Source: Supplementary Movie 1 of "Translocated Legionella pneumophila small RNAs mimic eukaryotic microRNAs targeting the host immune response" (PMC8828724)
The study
The authors study extracellular vesicles of the bacterium Legionella pneumophila: what they carry, whether they are made during infection of human cells, and what they might do in the host.

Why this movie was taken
It follows one labelled bacterium at high time resolution during infection of a living human U2OS cell that stably expresses Sec61β-GFP (an ER marker; no green is seen in the first and last frames). Before infection the bacteria were stained with the lipophilic membrane dye DiD and washed; DiD is shown in white, so any membrane derived from the bacterium should also be white. Single panel, 3D spinning-disk confocal time-lapse from Z-stacks, 63x objective. One image about every 30 s; the text says 18 min, but the red clock printed at top right runs from 15:06:42 to 15:20:10, about 13.5 min. Time after infection is not stated for this movie. The X and Y axis arrows at bottom left are each marked 2.10 µm.

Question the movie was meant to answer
Does a bacterium inside a living host cell release labelled membrane vesicles, and if so, when and where?

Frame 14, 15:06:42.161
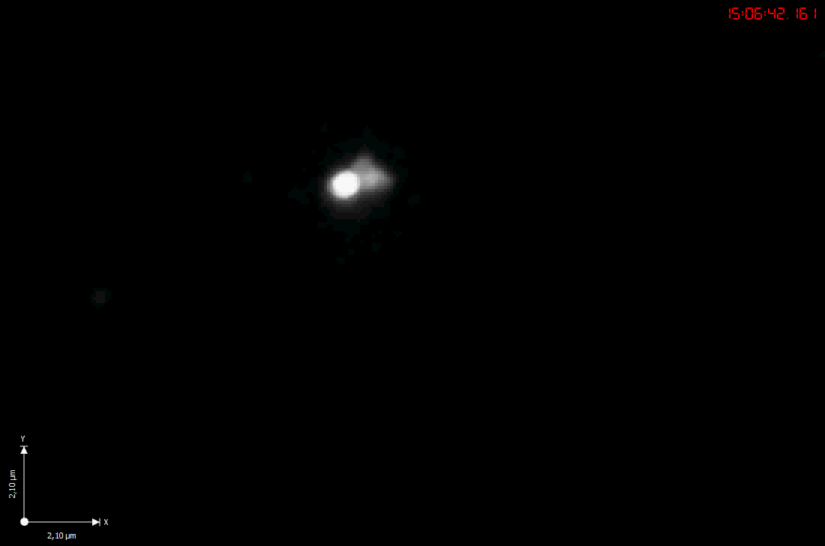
Legionella pneumophila is a Gram-negative rod that survives inside host cells by sitting in a vacuole. Through its Dot/Icm secretion system it remodels this vacuole with ER-derived membrane, which is why the U2OS host carries Sec61β-GFP. Like other Gram-negatives, it can also pinch off pieces of outer membrane as vesicles, typically tens to a few hundred nanometres across, carrying lipids, LPS, proteins and sometimes RNA. Inside a host, such vesicles would have to cross or fuse with the vacuole membrane to reach the cytosol. DiD was loaded into the bacterial envelope before infection, so labelled membrane leaving the cell should mark shedding, although free dye passing into host membranes could mimic it.

At the start, the bacterium holds nearly all the label in one compact body, an intense core about 0.8 µm wide with a dimmer, two-pointed lobe reaching about 1 µm to one side. The whole is just under 2 µm long, about one Legionella rod. The lobe could be the rest of a tilted or unevenly stained rod, or membrane already bulging or shed but still attached; one frame cannot decide. A very faint speck lies about 7 µm away, its origin unknown. The host ER gives no visible signal, so the vacuole's boundary and the bacterium's intracellular position cannot be checked here.

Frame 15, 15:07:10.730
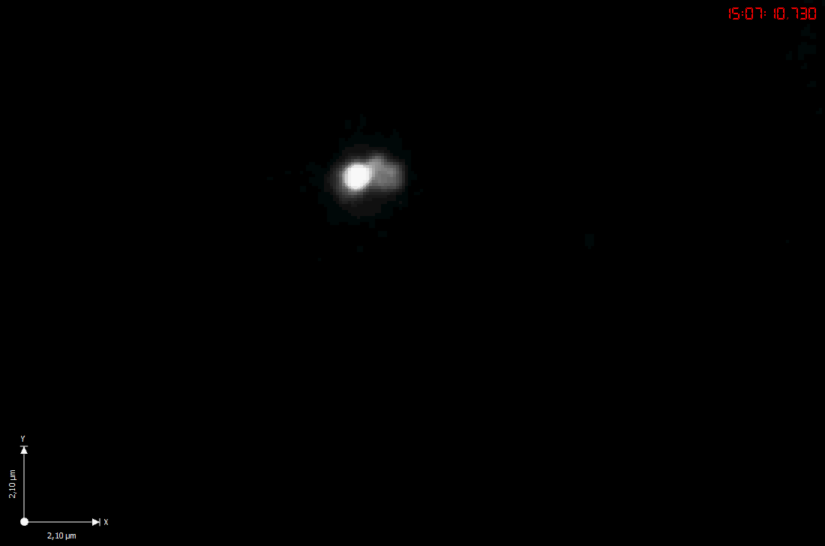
The bacterium still holds on to its labelled membrane, but the dimmer lobe is changing shape. Its two points have drawn into a rounder, slightly dimmer mass that is still joined to the intense core, most clearly by a short bridge along one edge. A rigid rod wall should not remodel like this in 29 s, so the change modestly favours soft membrane, perhaps a bulge or a vesicle still attached. A rod tilting or rolling within its vacuole could also change the outline, so budding is not established.

Core and lobe shift together by about 0.4 µm, which suggests they are physically linked. The vacuole may be jostled by cytoplasmic flow or moved along the cytoskeleton, but with no host landmark, drift of the whole cell or stage is equally possible.

No labelled piece has clearly separated. The distant speck is no longer visible, so it gives no evidence of shedding.

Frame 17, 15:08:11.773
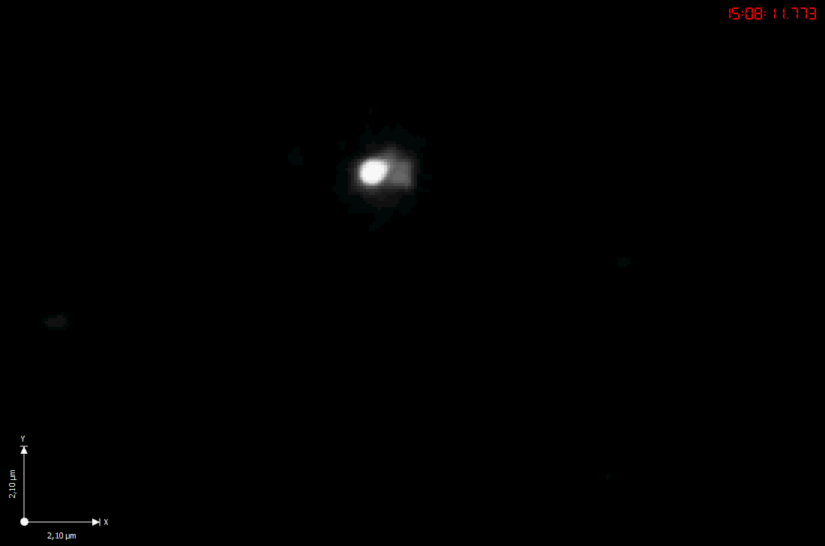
The bacterium sheds no visible membrane during this minute. The dimmer lobe stays against the intense core, and both move about 0.4 µm in the same direction, mostly in the second half, so they still behave as one linked body. The lobe opens into two prongs again while the core lengthens obliquely, then returns to a blunter mass beside a rounder core.

Because this change reverses within 30 s, the earlier rounding was not steady progress toward budding, and my preference for soft membrane was too strong. A rod rocking or rolling inside its vacuole would probably produce the same alternation, as would a floppy attached bulge. The lobe also looks somewhat dimmer, but tilt, bleaching or focus could explain that without loss of membrane.

A faint new speck lies roughly 10 µm away. If real, it could be dye-bearing membrane carried by host transport or entering the imaged volume, but nothing is seen travelling from the bacterium to that spot, so its origin stays open.

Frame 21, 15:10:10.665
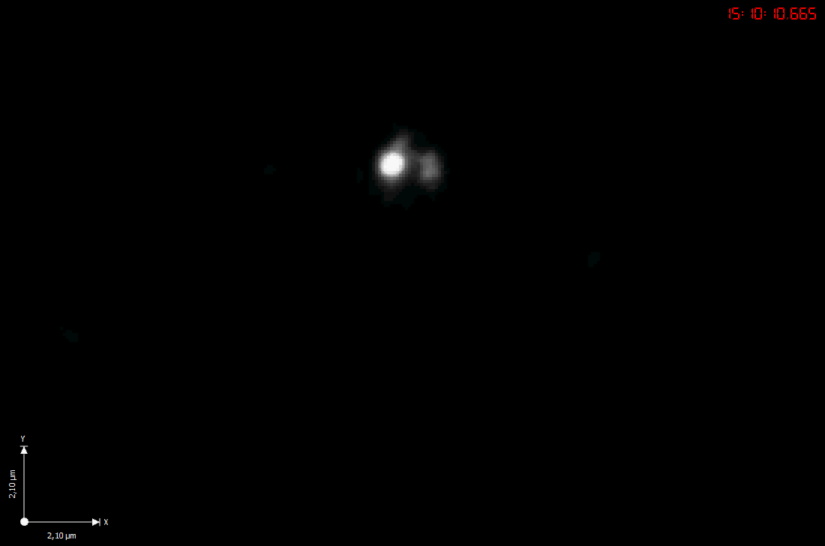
The bacterium and much of its dimmer labelled lobe are now coming apart. The lobe first resolves into two parts: a short spur that stays on the core and a rounder body that moves outward. The distance between core and body centres grows from about 0.8 to 1.0 µm, mostly during the middle of this two-minute interval, and a dim gap opens. Unlike the earlier shape changes, this gap persists and deepens.

That weakens my rocking-rod explanation, because one rigid rod should not open a gap along its length. DiD-bearing membrane shed from the envelope fits better, but a dye-carrying host compartment or a weakly stained second bacterium that was already alongside could also move away. The body, roughly 0.5 by 0.8 µm, is large for a single outer-membrane vesicle, since *Legionella* vesicles from culture measure about 100-200 nm [PMC10561282], though blur enlarges it and several could be clustered. Faint signal still spans the gap, so a thin tether is possible and full release is not shown. Both parts also shift the same way, the body farther, suggesting shared host or stage motion plus true separation.

At 15:09:11 a separate, much fainter labelled piece lies about 2.3 µm from the core, on the side away from the body. It is seen at that place in one frame only, with still fainter traces nearby in neighbouring frames. It could be a small vesicle already shed, or a passing dyed endosome; nothing links it to the bacterium.

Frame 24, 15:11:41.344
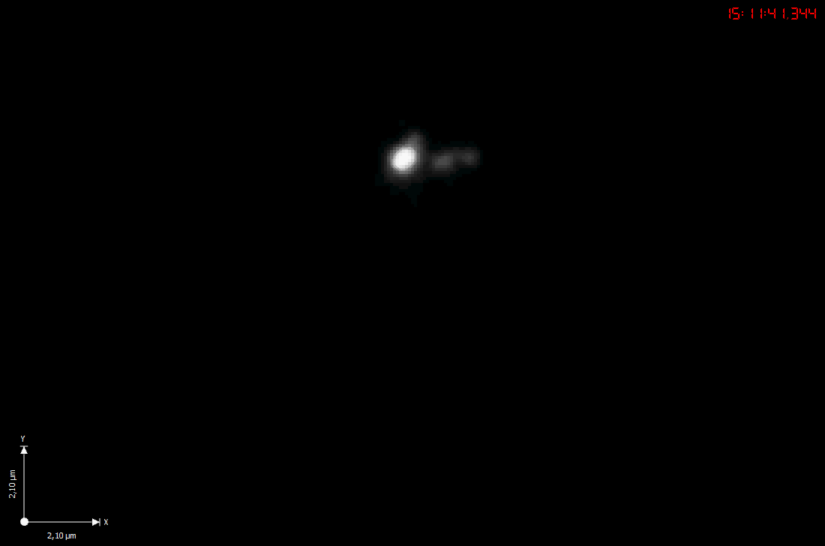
The labelled material beside the bacterium is now a chain of at least two linked parts, which supports the earlier idea that the large body could be a cluster of vesicles. Within the first 30 s the body resolves into two lobes. In the next 30 s the outer lobe swings from beside the inner one to the far side of it, reaching about 1.8 µm from the core, and then it nearly stops.

The inner lobe stays about 1.1 µm from the core and the lobes stay roughly 0.7 µm apart, so this looks more like a flexible pair pivoting than steady escape. Host cytoplasmic movement or a motor pulling on the outer lobe could drive it. A dim second rod turning is still possible, though the bent shape argues modestly against it.

Both lobes are dimmer than the single body was, probably because the label is spread out, though bleaching or defocus could contribute. Faint signal links the lobes, but a tether to the bacterium cannot be confirmed. The spur remains on the core.

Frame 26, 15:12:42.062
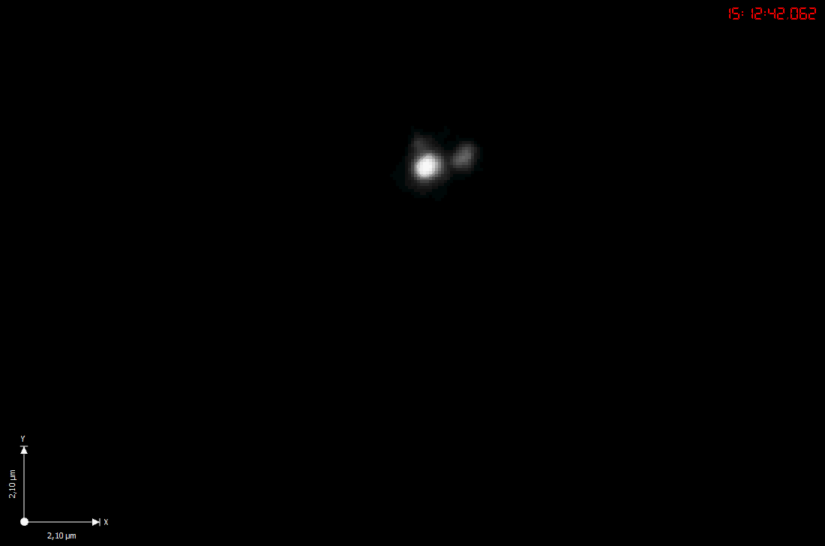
The bacterium's labelled material draws back together instead of escaping. In the first 30 s the two-lobed chain shortens into one mass, which then tightens into a brighter oblique body. That reversal fits a flexible vesicle cluster folding up, so its parts overlap and the label looks concentrated again. Vesicle fusion would look the same at this resolution, and a second, weakly stained rod tilting upright remains possible.

The core meanwhile moves about 0.7 µm toward the body, more in the first half (0.4 µm) than in the second, while the body's centre shifts only about 0.3 µm. Their separation ends near 1.1 µm, so the gap persists without widening. The spur barely changes position as the core passes beneath it, so it now projects from the opposite flank and is dimmer. Such unequal motion cannot be stage drift alone. The bacterium may be rolling or being pushed within its vacuole, while spur and body are loosely held, perhaps by host membrane. A tether pulling core and body together is also possible, but none is resolved.

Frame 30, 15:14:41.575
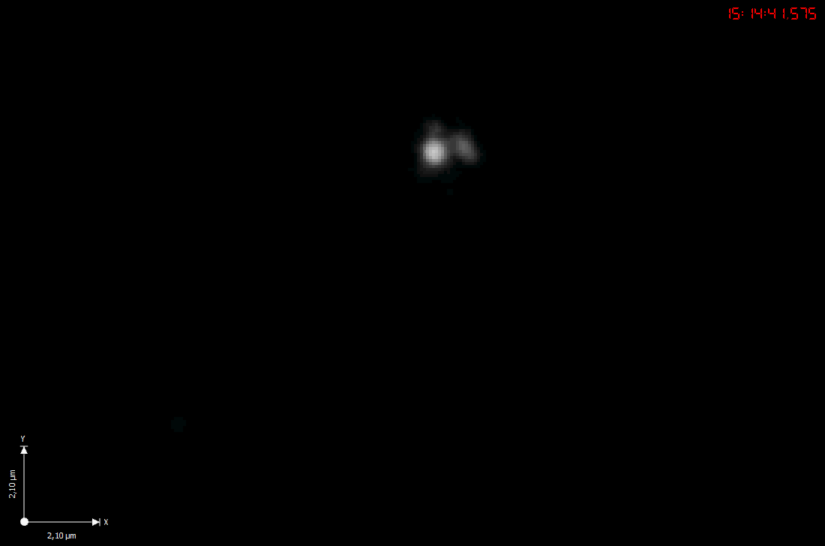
The shed-looking material opens into two lobes again and refolds beside the bacterium, so it is still being rearranged locally rather than carried away. The body first shrinks slightly, then divides into lobes about 0.6 µm apart. They persist for about 30 s, and in the last 30 s they overlap as one oblique body, now tilted opposite to its starting direction. The renewed split makes the earlier vesicle fusion reading less likely; a linked vesicle pair turning in three dimensions fits better. The steady lobe spacing would also suit a short, weakly stained rod with brighter ends, so a second bacterium stays possible.

The separation between core and body falls from about 1.1 to 0.8 µm, and faint signal again bridges the gap, though blur could supply it. Host membrane, perhaps the vacuole, may be confining them, or a tether may persist.

The core dims steadily, more likely from bleaching or focus than from membrane loss, since no new labelled piece is seen leaving. Faint distant specks follow no traceable path from the bacterium.

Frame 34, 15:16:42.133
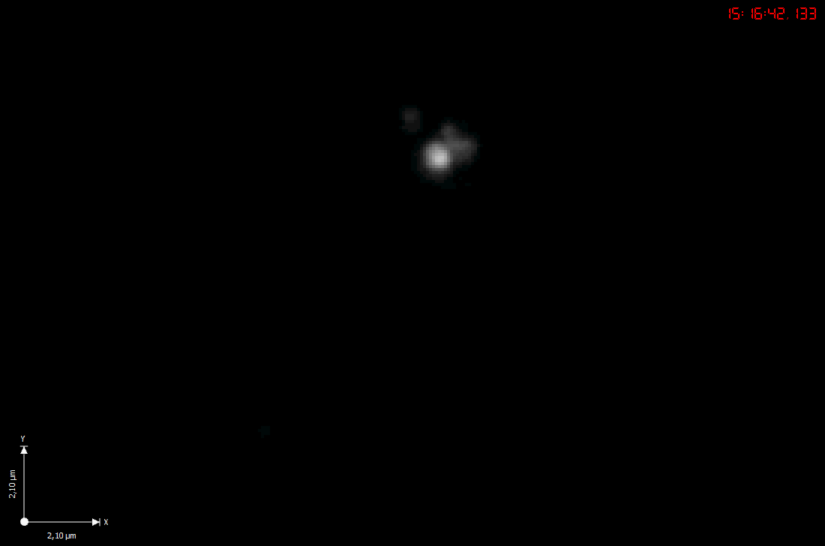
The bacterium now has a conspicuous labelled piece clearly apart from it, well brighter than the fleeting speck near it seven minutes earlier: a dim body about 0.5 µm wide and 1.4 µm from the core, with no visible bridge. It appears within the last 30 s, so its release is not caught. Shedding from the spur or nearby chain, followed by host-driven movement at about 0.04 µm/s, is plausible. Vesicles entering from elsewhere, or dye in a passing host endosome, would look the same, and a spur-like lobe remains beside the core.

Before this, the larger body draws in to about 0.7 µm from the core, then stretches into a tapered arm and shortens again. The gap opened earlier has closed in projection, so that separation cannot be counted as a completed release. The spur swings toward the body, probably as the bacterium rolls or the cluster pivots on it. Such continual reshaping favours soft, loosely held membrane over a second rigid rod, though overlap in projection could still mislead.

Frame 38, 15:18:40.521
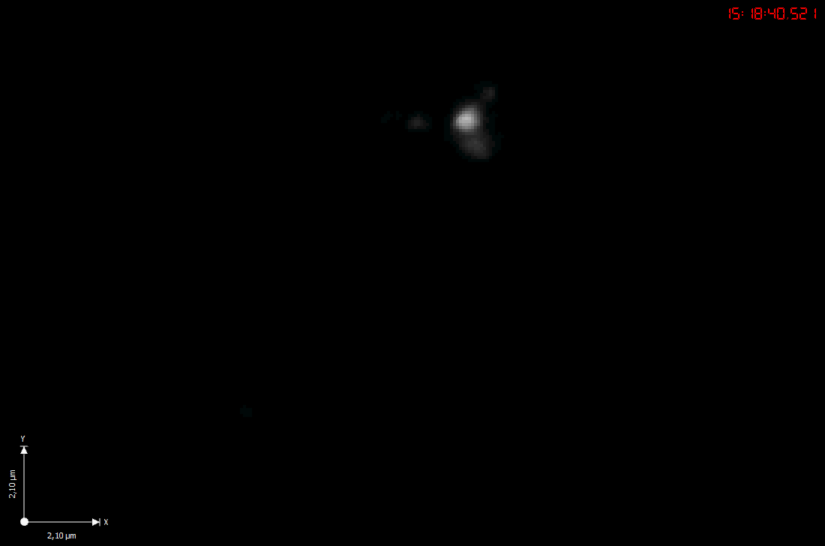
Small DiD-labelled pieces are now moving several micrometres through the space beside the bacterium, so labelled membrane is no longer confined to its surface. Their distance from the core goes from about 1.4 to 4.8, back to 2-3, then about 3 and finally 1.4 µm. If this is one vesicle, its first step averages 0.16 µm/s. Its total signal falls only by about a third in two minutes, not much more than the core's, which modestly favours a single object. Motor-driven host transport in both directions would explain such reversals, and 4.8 µm would lie outside a tight vacuole. Free diffusion, or different vesicles or dyed endosomes in each frame, remains possible. The signal becomes double or elongated, but one piece moving during the Z-stack could do that.

The two attached lobes stay together until the last 30 s, when the core moves about 0.8 µm. The spur travels with the core at roughly its old distance, now with a dim gap between them. The larger lobe shifts only about 0.3 µm, so the core slides past it and the lobe ends up some 80° farther round. One attached piece is therefore carried along while another stays nearly in place, as the spur did earlier, so the two are not fixed to one rigid wall. The bacterium pushing past loosely held membrane would do this. Alternatively, the dim tail on that flank in the preceding minute may have brightened as the old lobe passed out of view. No release is caught.

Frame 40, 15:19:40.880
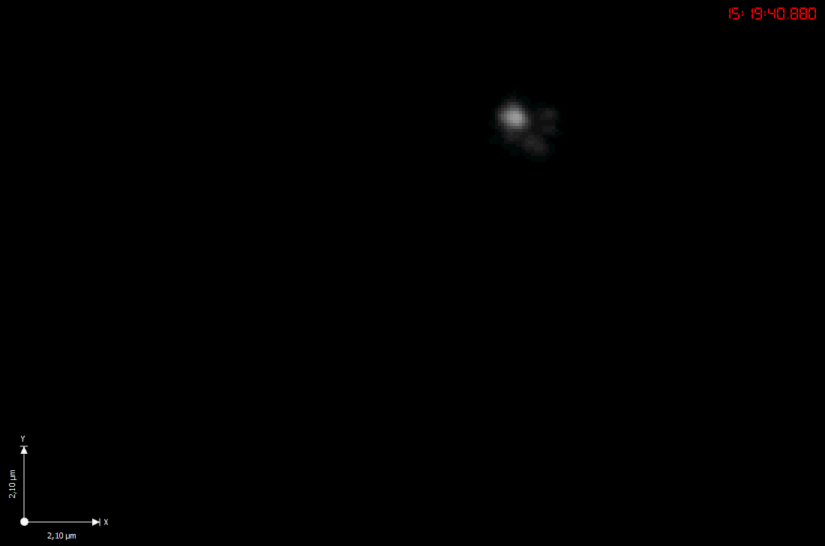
The bacterium carries a loose set of DiD-labelled pieces with it as it moves about 1.3 µm in the minute, with the larger step in the second half. In the first 30 s the larger lobe gives way to two spots about 0.8 µm apart, the brighter one 1.4 µm from the core with a dark gap between. By the end they form one dim oblique mass about 1.0 µm from the core, while the spur has become a faint pair. This resembles the earlier opening and refolding, so the separation is again not a completed release.

Because the pieces rearrange yet keep up with the core, they are probably held by a shared vacuole or fine membrane links, although whole-cell or stage drift could add common motion. Several independent spots make one stiff second rod less likely as the sole explanation.

The free piece on the opposite side is gone within 30 s. It may have left the imaged volume, faded or rejoined the cluster as one of the spots, so its fate and bacterial origin stay unproven.

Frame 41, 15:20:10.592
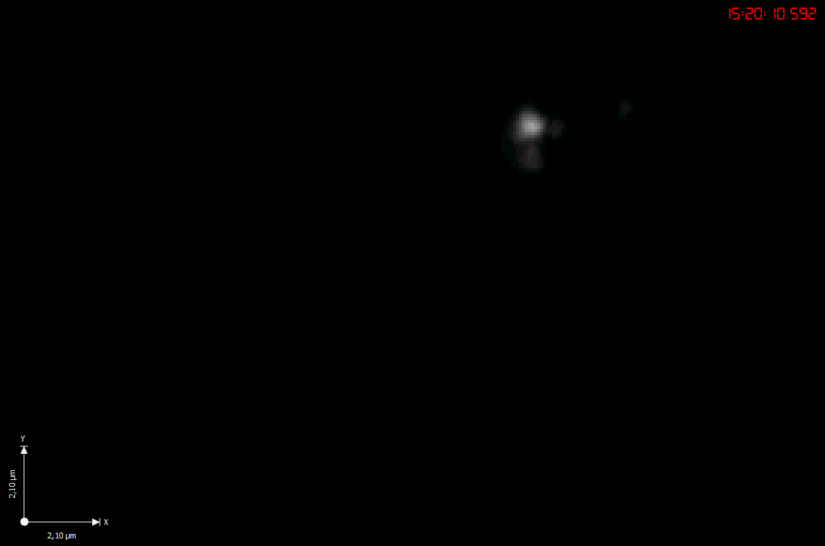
The bacterium ends the movie with labelled material still gathered around it and one small piece lying clear, about 2.7 µm from the core. In these 30 s the faint pair is replaced by a single spot about 0.7 µm from the core, while the new speck appears about 2 µm beyond it. One member of the pair may have detached and been carried outward at roughly 0.07 µm/s, within reach of host transport or diffusion. The pair could equally have merged or overlapped while an unrelated vesicle or dyed endosome, perhaps the earlier free piece, entered the imaged volume.

The core moves about 0.5 µm, and the larger mass swings some 40° around it at nearly constant distance. The spot does not turn with it, so the pieces are not one rigid body; loose confinement beside the bacterium still fits best.

Overall, shedding of DiD-labelled membrane is plausible, but no release is caught. Without a visible vacuole boundary, escape into the cytosol stays unproven.

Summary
*Legionella* carries DiD in its envelope, so membrane leaving the bacterium should stay labelled. At 15:06:42 nearly all the label sits in one intense core with a dimmer attached lobe. The lobe changes shape, and by 15:10:10 a rounder body has moved about 1.0 µm from the core, leaving a spur behind; at 15:09:11 a faint separate piece also shows briefly about 2.3 µm off on the other side. By 15:11:41 the body is a two-lobed chain reaching about 1.8 µm. It folds up by 15:12:42, reopens and refolds by 15:14:41, and has closed on the core in projection by 15:16:42, so it was not a completed release. A brighter distinct piece then appears 1.4 µm away. Over the next two minutes, labelled pieces lie up to 4.8 µm from the core. At 15:20:10 one speck lies about 2.7 µm off, and loose pieces still surround the bacterium. The core dims, probably mostly by bleaching. Vesicle shedding followed by loose confinement, perhaps in the vacuole, fits best, though a second weakly stained rod is not fully excluded.

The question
The movie answers partly. DiD-labelled pieces lie near the bacterium and sometimes clearly apart from it, which is consistent with vesicle release. The best evidence is the body separating at 15:10:10, the free pieces from 15:16:42 to 15:18:40, and the outlying speck at 15:20:10. No frame catches a piece pinching off and leaving for good. The first body was already alongside at the start and later returned, and the free pieces cannot be traced to the bacterium. Earlier footage in the same recording already shows the side lobe, an outer piece about 1.4 µm from the core at 15:06:11, and separate specks several micrometres away from its first minute, so any shedding may predate these notes. The timing of release is therefore unknown. Location is also open: without visible ER, vacuole or cell boundary, neither release inside the vacuole nor escape into the cytosol can be shown. In *Dictyostelium*, electron microscopy showed blebs on *Legionella* inside its phagosome [PMC10561282], so release within the vacuole is plausible. Dyed host endosomes remain an alternative: in the study's companion movie, purified DiD-labelled vesicle material travels inside Rab5/Rab7 endosomes.

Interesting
1. The labelled pieces open, pivot and refold beside the bacterium yet broadly travel with it, although at 15:12:42 and 15:18:40 the core moves past a piece that stays nearly in place. Fine membrane tethers or a shared vacuole may hold them. I am moderately sure of the loose association and unsure of its cause. In the companion movie, one purified labelled object, 0.3 to 0.6 µm long, also alternates between one and two lobes, so such shapes alone do not show budding. Super-resolution imaging with a vacuole marker, or correlative electron microscopy, would separate these causes.

2. Separate pieces change distance from the core outward and back, at up to about 0.16 µm/s if they are one object. Their similar total signal from 15:16:42 to 15:18:40 modestly supports one object. This could mean vesicles are carried in host compartments by motors moving both ways. My confidence is low, because 30 s sampling cannot secure identity. Faster volumes with endosome markers, an outer-membrane protein tag and nocodazole would test it.

3. The core shifts about 5.4 µm during the movie, mostly in one direction, with uneven steps. The host may be moving the vacuole along its cytoskeleton. A faint distant speck seen from 15:09:40 to 15:11:10 does not share the core's sideways shift, which argues weakly against stage drift alone, but the speck may move by itself. The displacement is certain in the image; its cause is uncertain, since cell or stage drift could add to it. Labelled nuclei, fixed beads and microtubule or actin inhibitors would distinguish these.

